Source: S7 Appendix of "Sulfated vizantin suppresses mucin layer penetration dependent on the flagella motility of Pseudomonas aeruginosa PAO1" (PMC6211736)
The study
The authors test whether sulfated vizantin, a sulfated, soluble form of the trehalose-derived compound vizantin, affects flagellar motility of the bacterium Pseudomonas aeruginosa PAO1. They compare treated and untreated wild-type cells, and a strain deleted for fliC, the gene for the flagellar filament protein.

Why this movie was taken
It is one of three example movies from the cell-tracking assay and shows the ΔfliC strain without sulfated vizantin. After 3 h of incubation the culture was mixed with 0.5% agarose gel, loaded onto a glass slide and filmed on an EVOS microscope with a 100× objective, for 20 s according to the caption. Single panel, greyscale; no fluorescent marker is mentioned. In the assay a field holds about 30 cells, and each cell's speed was computed from the distance moved in 20 s, with 1 µm/s as the threshold. No scale bar or clock; the frame interval is not stated.

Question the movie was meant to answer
How do individual ΔfliC cells behave over 20 s in this preparation, and do any change position?

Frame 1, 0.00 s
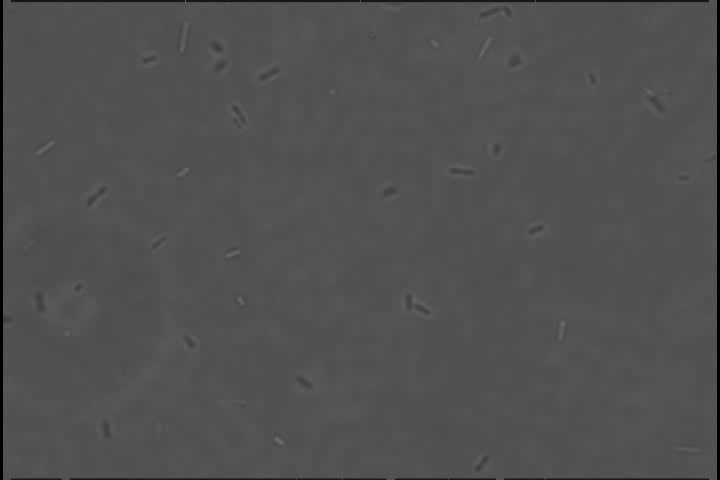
These are *Pseudomonas aeruginosa* cells that cannot build a flagellar filament. A wild-type cell normally swims with a single polar flagellum: an ion-driven motor in the envelope turns a hook and a long helical filament of FliC flagellin, which pushes against the fluid, typically at tens of µm/s. Without fliC, the motor and hook may still assemble and turn, but there is no propeller to make thrust. Type IV pili probably remain, but they pull cells along surfaces slowly and in jerks. This untreated strain therefore shows how much displacement remains without swimming, from Brownian jostling, drift of the medium or pili. The 1 µm/s threshold means about 20 µm net in 20 s, more than diffusion should give a cell this size, especially in agarose.

At the start, some 30 to 40 cells lie scattered at all orientations, mostly as single rods, with no shared alignment that would suggest flow. A few touch end to end at an angle, possibly daughters still together after division, though chance contact would look the same. Cells appear dark or bright probably because they sit at different depths, and the shortest ones may be tilted. One frame cannot show motility; these positions are the reference for it.

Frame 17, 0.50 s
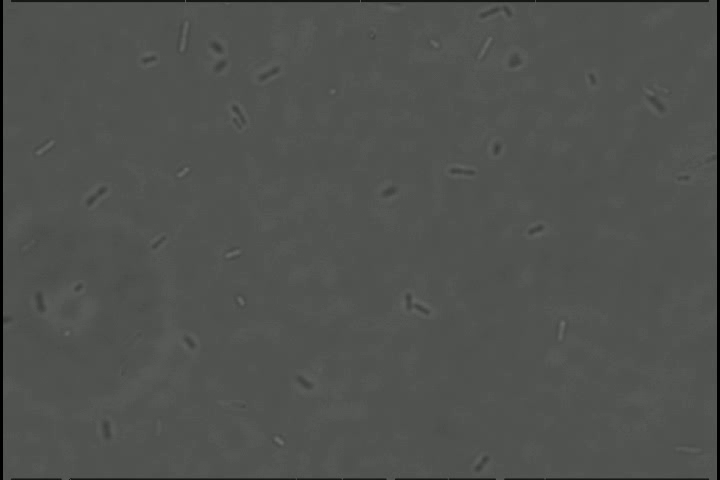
The ΔfliC cells are staying put. Over this half second every rod I can follow keeps its place and angle, including the angled pair in mid-field and the two rods lying side by side. If the time labels hold, a wild-type cell swimming at tens of µm/s would have covered several body lengths, so no cell here shows swimming, as expected without a filament. Half a second is too short to rule out slow pilus-driven movement.

The stillness goes further than the mutation requires. A rod this size free in water should visibly jostle and turn by some tens of degrees in this time. These cells do neither, and their dark or bright contrast holds, so they are not obviously changing depth either. Probably the agarose is confining them or they are stuck to the glass. Small changes in the faintest rods are compression settling, not movement.

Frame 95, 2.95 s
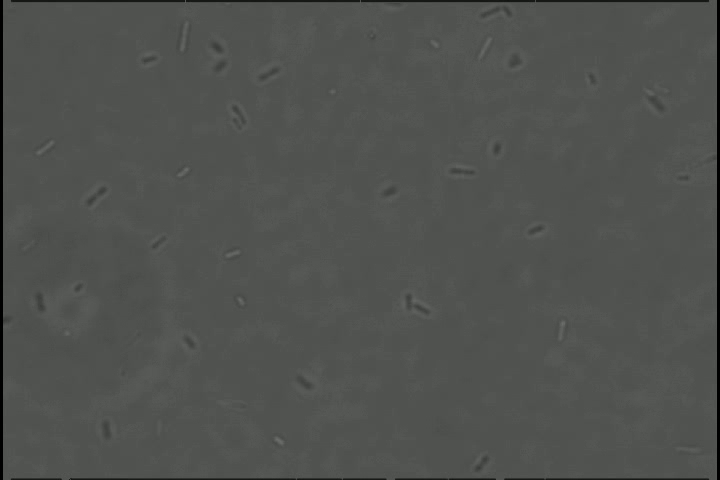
The ΔfliC cells remain locked in place through nearly 3 s. Every rod I can follow, dark or bright, keeps its position and angle, and the angled pair has not opened or slid apart. There is no shared drift either, so the gel is not flowing.

The longer wait strengthens the case for confinement. A rod this size free in water should by now have wandered about a body length and largely lost its starting orientation. If the contrast differences do reflect depth, stillness at several depths fits trapping in agarose better than sticking to one glass surface, though this is not settled.

Type IV pili, known from other work to retract at roughly 0.5–1 µm/s, could have produced a visible tug in this time, but none appears; slower or rarer pulls remain possible. Missing filaments explain the lack of swimming, but not the lack of Brownian motion.

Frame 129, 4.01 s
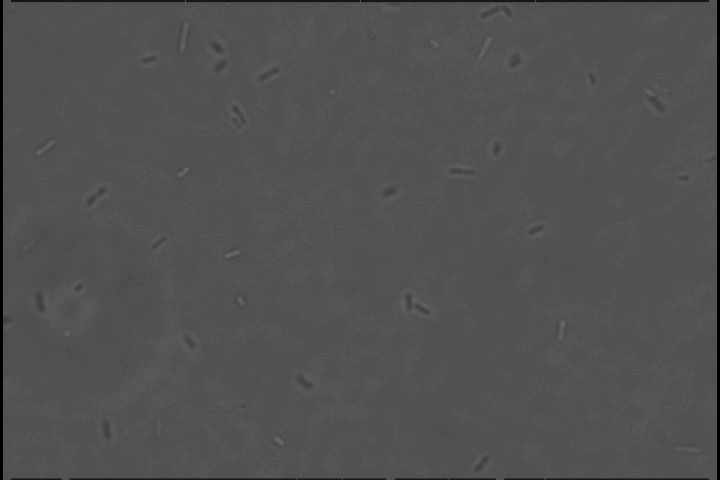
The ΔfliC cells still hold their places and angles, so 4 s have now passed without a visible swim, turn or shared drift. A cell at the assay's 1 µm/s threshold would by now have moved about 4 µm, more than a typical body length for this species, yet no rod I can follow comes near that.

The cells also make no clear out-and-back excursions within this second, which weakens the case for brief pilus tugs followed by recoil. Nor does any rod pivot about one end, as a cell stuck by a working flagellum can do, which fits the missing filament. The faint rod at the field edge loses contrast, but other faint outlines flicker similarly, so I do not read this as a cell leaving.

Because the gel or glass is probably holding these cells, their stillness alone cannot separate lack of propulsion from trapping. The study's movie of untreated wild type, described as the same preparation, helps: several cells there swim across the field and others turn in place, so that gel does not by itself stop a cell with a working filament.

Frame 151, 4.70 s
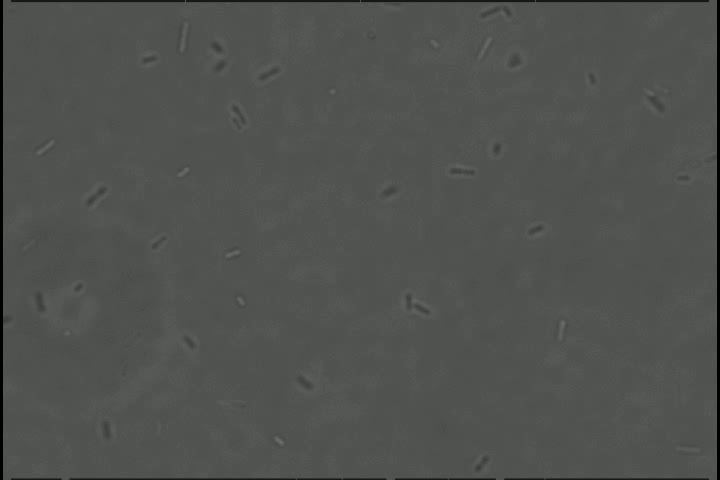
The ΔfliC cells did not visibly move or turn over these 0.7 s. Rods, side-by-side cells and the angled pair all keep their places, with no brief excursion and return, so this interval again shows neither swimming nor pilus tugs. Faint rods weaken only as the compressed background smooths, so this is not evidence of cells changing depth.

The gel could account for much of the hold. In other work, pores in 0.2% agar, a gel formed mainly of agarose, averaged about 0.7 µm with a wide spread (PMC13188907), close to the width of a rod, so a cell lodged in a narrow space may be unable even to rotate passively. The mesh cannot be that tight everywhere, though, because wild-type cells swim in the companion movie of the same stated preparation.

Stillness does not mean these cells are dead or inactive. A few rods look notched at mid-length, perhaps dividing, but growth and septation take minutes and could not show here.

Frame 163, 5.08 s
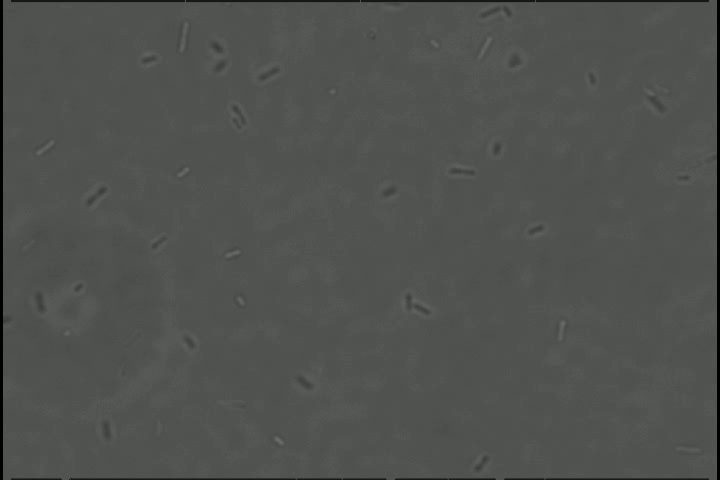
The ΔfliC cells stay where they were, so about 5 s, roughly a quarter of the assay's tracking window, has passed without visible swimming, turning or pilus-driven displacement. The angled pair keeps its angle and contact, and the isolated rods around it show no out-and-back movement in this interval. A cell holding the 1 µm/s threshold speed from the start would by now be about 5 µm from where it began.

The faint rod at the field edge, which lost contrast earlier, is clearer again in the same place as the compressed image refreshes, supporting the earlier reading that it never left.

Stillness does not show that the motors have stopped. Any motor still turning a bare hook would make little thrust, and slight rolling of the body about its long axis would be invisible in a smooth rod. The movie therefore reports displacement, not motor activity.

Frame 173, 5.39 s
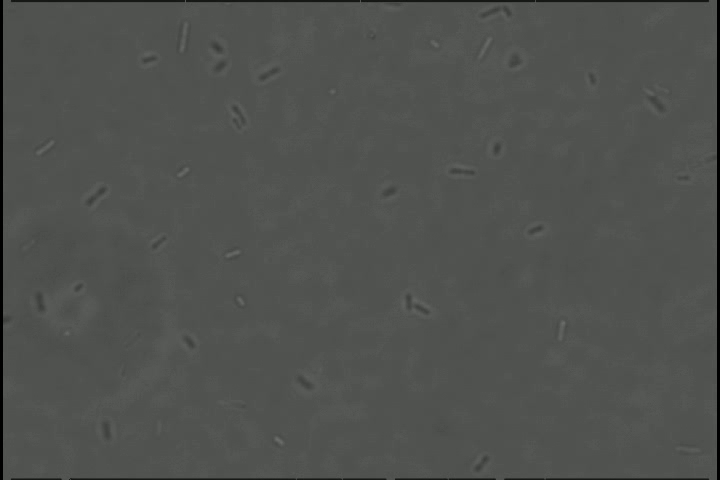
The ΔfliC cells did not visibly move or turn in these 0.3 s. Both the sharply focused rods and the blurred ones, probably at other depths, keep their places and angles, and none shows even a brief wobble between the two times. A swimmer at tens of µm/s would have crossed several µm even in this short interval. A slow pilus pull would cover only a fraction of a cell length, so this interval says little about pili. The faintest outlines strengthen and weaken in place, no more than the compressed background does.

The strength of the gel is uncertain, because mixing with culture may have diluted the 0.5% agarose and widened its pores. In other work, flagellated *P. aeruginosa* runs, reverses and pauses inside soft agar, and confined cells can swing their filament between pore openings until they escape (PMC13188907). A gel that damps passive motion therefore need not stop a cell with a working filament, whereas these mutants lack the filament that would work them free.

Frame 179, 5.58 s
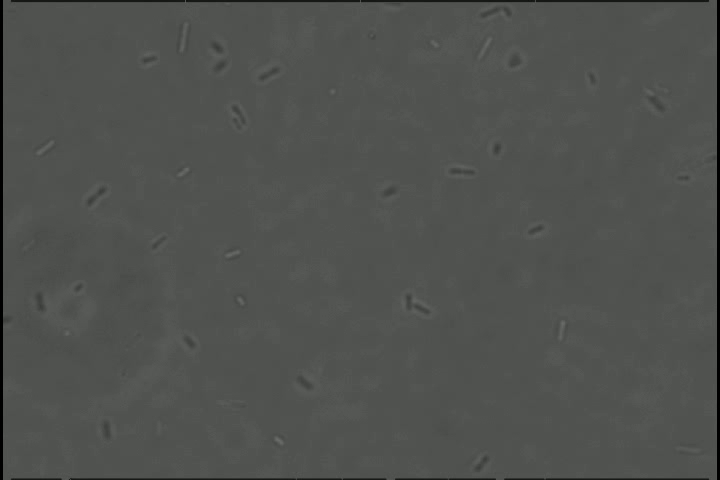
The ΔfliC cells did not visibly move or turn over these 0.2 s. The rods in mid-field, including a blurred one probably lying at another depth, keep both place and angle. Too little time has passed to test for slow pilus pulls, but a freely suspended rod would typically jostle by a few tenths of a micrometre and turn by ten degrees or more, so the absence of any such motion across the field again points to cells held by gel or glass.

The angled pair also keeps its contact, but this does not tell us whether the two are daughters still joined after division or neighbours that met by chance: single rods are equally still, so whatever holds them would keep either kind of pair together. The faintest outlines change only as much as the compressed background does.

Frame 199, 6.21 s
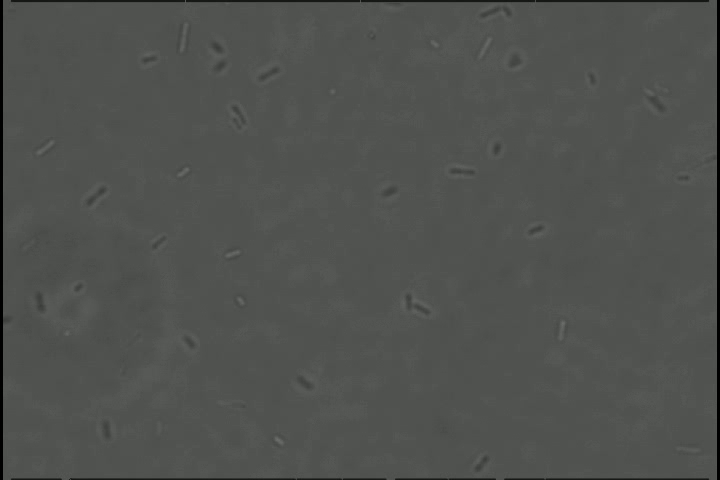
The ΔfliC cells did not visibly move or turn over these 0.6 s, so their displacement is still far below the roughly 6 µm that a cell at the threshold speed would have covered by now. A steady pilus pull at typical retraction speed would shift a rod by about 0.3-0.6 µm in this interval, a visible fraction of its length, but the rods in mid-field show no such step.

The short, compact cells add something about what holds them. They stay as short as before instead of lengthening and shortening as a tumbling rod would. If they are rods tilted toward the viewer, the surrounding gel is probably supporting that tilt; a cell attached to glass by one pole would usually wobble. They could instead be short cells lying flat, so this only modestly favours gel trapping. The streak at the field edge sharpens in place as the compressed image refreshes, so it is not a cell arriving.

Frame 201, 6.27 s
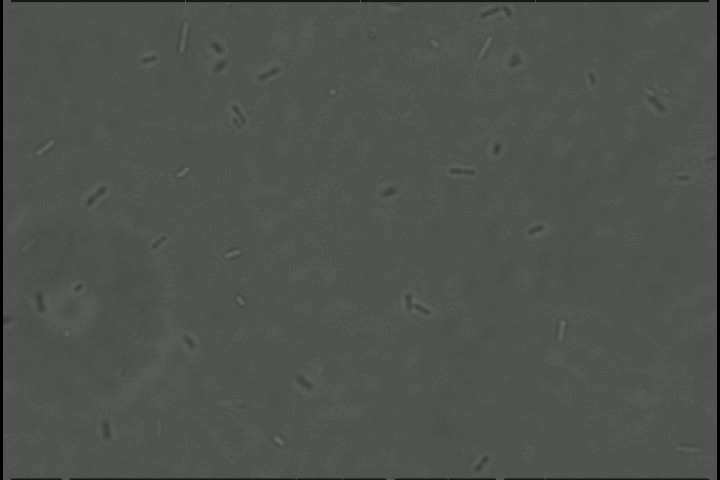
The ΔfliC cells did not visibly move or turn in these 0.06 s, so the interval adds little. A wild-type swimmer at tens of µm/s could still have shifted by a micrometre or so, and no rod does. A pilus pull or Brownian step would be too small to judge over so short a time.

The long rod in mid-field keeps a lighter constriction at its middle at both times, as it has since the start. Its length, roughly one and a half times that of several neighbours, also suggests that it may be close to dividing. A persistent mid-length dip is what a forming septum would give, though two rods lying end to end or the optics of a thick cell could look alike. The streak at the field edge fades as the compressed image refreshes, so it gives no evidence of a cell leaving.

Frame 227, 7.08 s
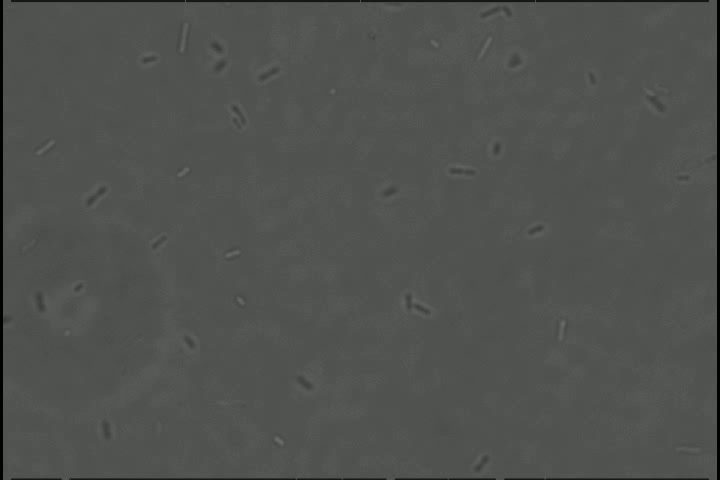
The ΔfliC cells did not visibly move or turn over these 0.8 s. The rods in mid-field, sharp and blurred alike, and the angled pair keep place and angle throughout, with no excursion and return in between. A steady pilus pull at typical retraction speed would have shifted a rod by roughly 0.4-0.8 µm, so none of the cells I can follow shows one.

About 7 s of near-zero displacement also limits what these cells can still score. If the assay uses net distance over 20 s, a cell starting now would have to average about 1.5 µm/s for the remaining 13 s to reach the threshold. That is easy for a swimmer but faster than type IV pili usually pull, so a late pilus-driven move would probably still count as non-motile. The threshold therefore selects for swimming, though this movie alone cannot separate the missing filament from trapping by the gel or glass.

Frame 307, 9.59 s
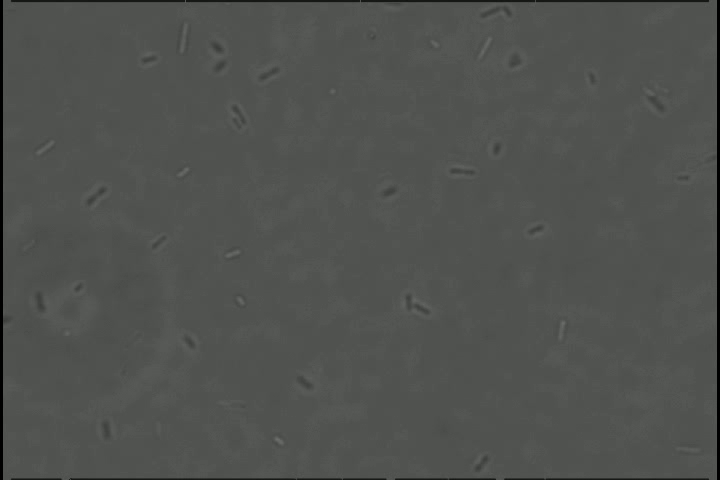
The ΔfliC cells are held rather than merely slowed: nearly half the 20 s window has passed, and no rod has visibly moved or turned in this 2.5 s stretch. A single pilus pull at typical retraction speed could have moved a cell by 1-2 µm here, but none appears.

The accumulated time separates two kinds of hindrance. A free rod would typically have wandered about 3 µm by now. In a merely more viscous medium, smaller steps would still add up, whereas nearly all these cells remain where they started to within a small fraction of a cell width. That fits an elastic hold by gel or adhesion to glass.

One cell has slipped a little. A long bright rod near the upper edge has crept along its own axis since the start by about 5% of its length, both ends shifting the same way while its neighbours stayed. A gel pocket that grips the sides more than the ends would allow this; a slow pilus pull or local settling of the gel could also do it. It is far too slow to be swimming.

A tiny speck above the mid-field rods is still. If it is debris, it should diffuse faster than a cell, so its stillness would favour trapping, but it could be a rod seen end-on or dirt on the optics.

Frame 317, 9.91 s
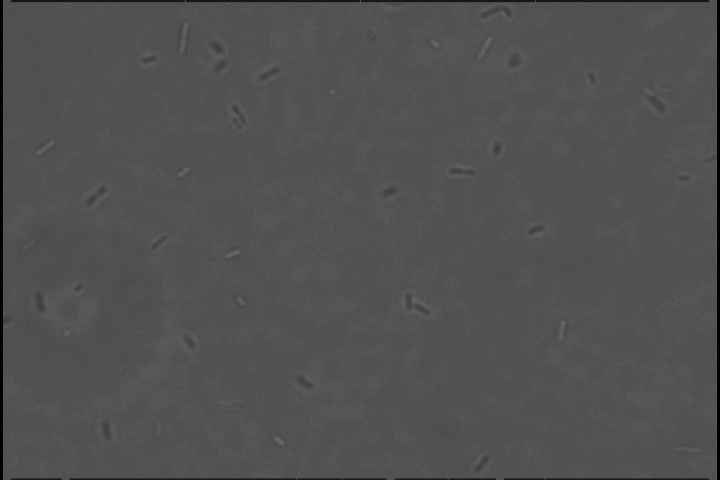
The ΔfliC cells did not visibly move or turn over these 0.3 s, so they remain held in place at about 10 s, roughly half of the stated window. The angled pair and the sharp and blurred rods near it keep their places throughout.

Close timing matters because *P. aeruginosa* is known from other work to swim in runs broken by reversals, so a cell can travel far yet score a small net distance. No rod here goes out and comes back within the interval, so low net displacement is not hiding reversing swimming, which fits the lack of a filament.

One caveat on the earlier argument for an elastic hold: compression can suppress very small shifts, so jitter well below a cell width could be missed. The absence of accumulated wandering is therefore stronger evidence of restraint than the lack of wobble over such short intervals.

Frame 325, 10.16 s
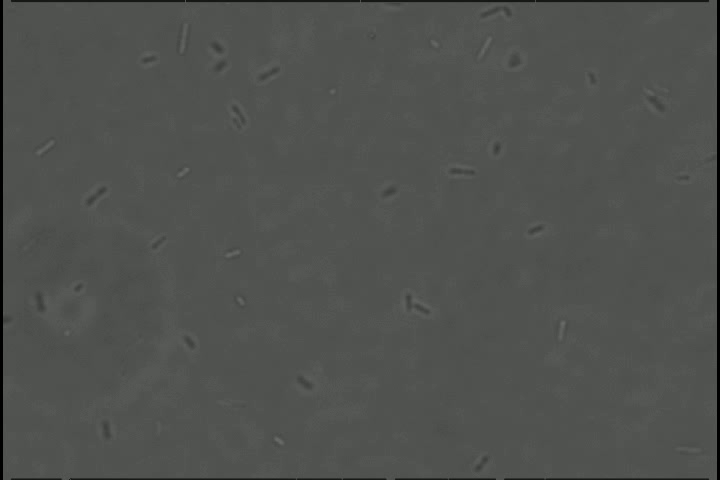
The ΔfliC cells did not visibly move or turn over these 0.25 s. The mid-field rods and the angled pair keep their places throughout, while the faintest outlines near the field edges weaken in place along with the compressed background, so no cell is leaving.

With about half the stated window gone, the uniformity of the population is informative. The untreated wild-type movie from the same stated preparation is mixed: several cells swim, some turn in place and others stay as still as these. None of the roughly 30 cells I can follow here has swum. Statistically, zero in 30 still allows a true motile fraction of up to about 10%, so one field cannot exclude rare movers. Deleting fliC should remove the filament from every cell, which would explain the absence of even a motile minority. Trapping alone explains it less well, because the gel does not hold every wild-type cell, although this sample could have set more firmly.

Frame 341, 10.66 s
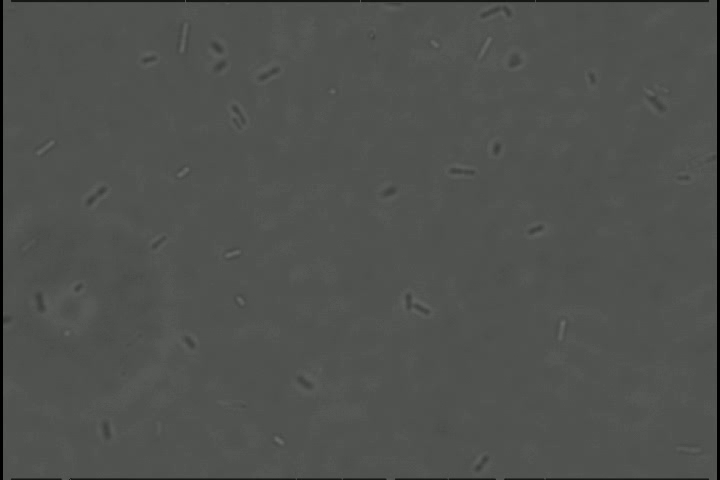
The ΔfliC cells did not visibly move or turn over these 0.5 s. The long rod, the blurred cell near it and the angled pair in mid-field all keep their places throughout, with no excursion and return. A steady pilus pull at typical retraction speed would have shifted a rod by about 0.25-0.5 µm, and none of the clearly seen cells shows one.

The absence of newcomers adds a little to the earlier count of zero swimmers in about 30. Judging from rod length, the field is probably less than 100 µm wide, so a swimmer starting outside it could enter and cross within a few seconds, as several cells do in the untreated wild-type movie. No such cell appears in this interval or in the earlier ones I have described, so cells just beyond the field give no sign of swimming either. This fits the missing filament; restraint by gel or glass probably adds the lack of passive motion.

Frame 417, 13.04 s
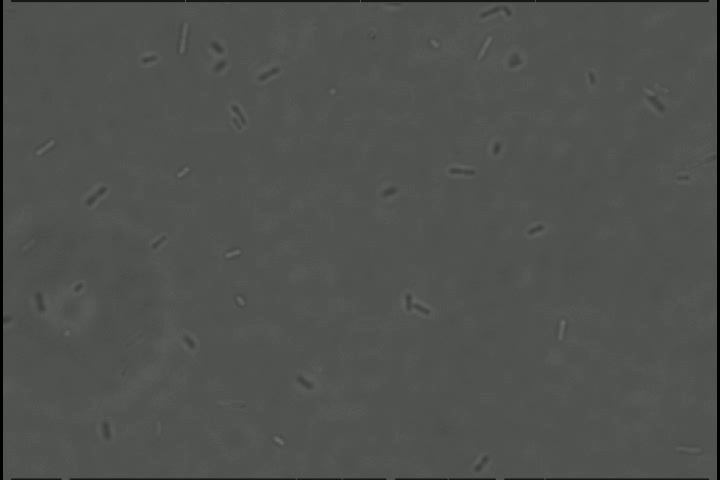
The ΔfliC cells did not visibly move or turn over these 2.4 s, so they remain held at about 13 s, roughly two-thirds of the stated window. The blurred rods, the short bright cells and the angled pair keep their places and angles throughout, with no excursion and return. The faint outlines that sharpen by the end do so in place, as the compressed image refreshes.

A steady pilus pull at typical retraction speed would have shifted a rod by about 1-2 µm, and none did. That does not show that pili are absent or idle. In other work, twitching occurs on surfaces, where a pilus anchors ahead and the cell body is free to slide. In a cell enclosed by gel or stuck to glass, retraction could build tension without moving the body. The missing pilus movement, like the missing Brownian motion, may therefore reflect restraint by the preparation, whereas fliC deletion by itself would explain only the lack of swimming.

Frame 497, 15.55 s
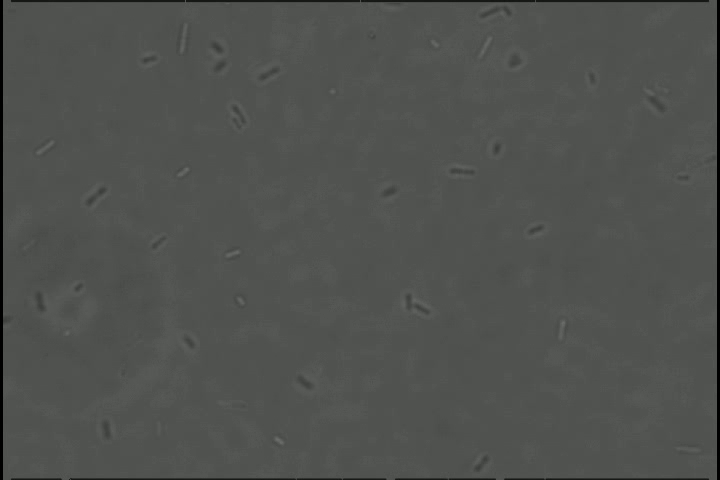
The ΔfliC cells did not visibly move or turn over these 2.5 s, so at about 15.5 s no rod I can follow has left its starting place. A cell starting now would need to average about 4.5 µm/s to reach 20 µm net by 20 s, which only swimming could plausibly supply.

The assay tracks cells in the plane, so motion along the optical axis could escape it, but these cells show none. The dark, bright and blurred rods each keep their own contrast and sharpness throughout. A free rod would typically wander a few µm vertically in 15 s, enough at 100× to change its focus and probably its contrast. Low in-plane displacement is therefore not hiding vertical swimming, diffusion or settling. Restraint in depth as well as in the plane again fits gel or adhesion, and does not follow from losing the filament alone.

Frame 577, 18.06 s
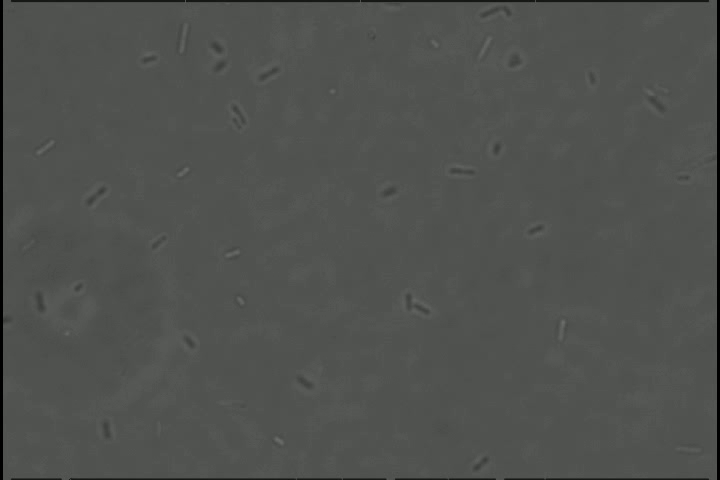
One ΔfliC cell turns slightly while the rest stay held. From about 16.3 s, the two-lobed rod nearest the lower edge swings by about 8 degrees within roughly 1.7 s and stops at the new angle. Its lower pole moves more than its upper pole, by only a fraction of a cell width, so the cell reorients rather than travels. Before this it had held its angle to within about half a degree.

The turn is not swimming: it is small, happens once and gains no distance. The gel or surface bond probably gave way a little at one pole, letting thermal motion or released strain turn the body; a single weak pilus tug would look the same. It does not resemble the repeated in-place turning of some wild-type cells in the companion movie.

The long rod, the blurred cell near it and the angled pair show no visible change. At about 18 s the largest net shift I can find, the creep of the long bright rod near the upper edge, is still only about 6% of its length, probably near 0.2 µm, or about 0.01 µm/s. A freely diffusing, unpropelled rod would probably score about 0.2-0.3 µm/s, also non-motile. The threshold therefore groups held cells with free non-swimmers, and only the near-zero value shows restraint.

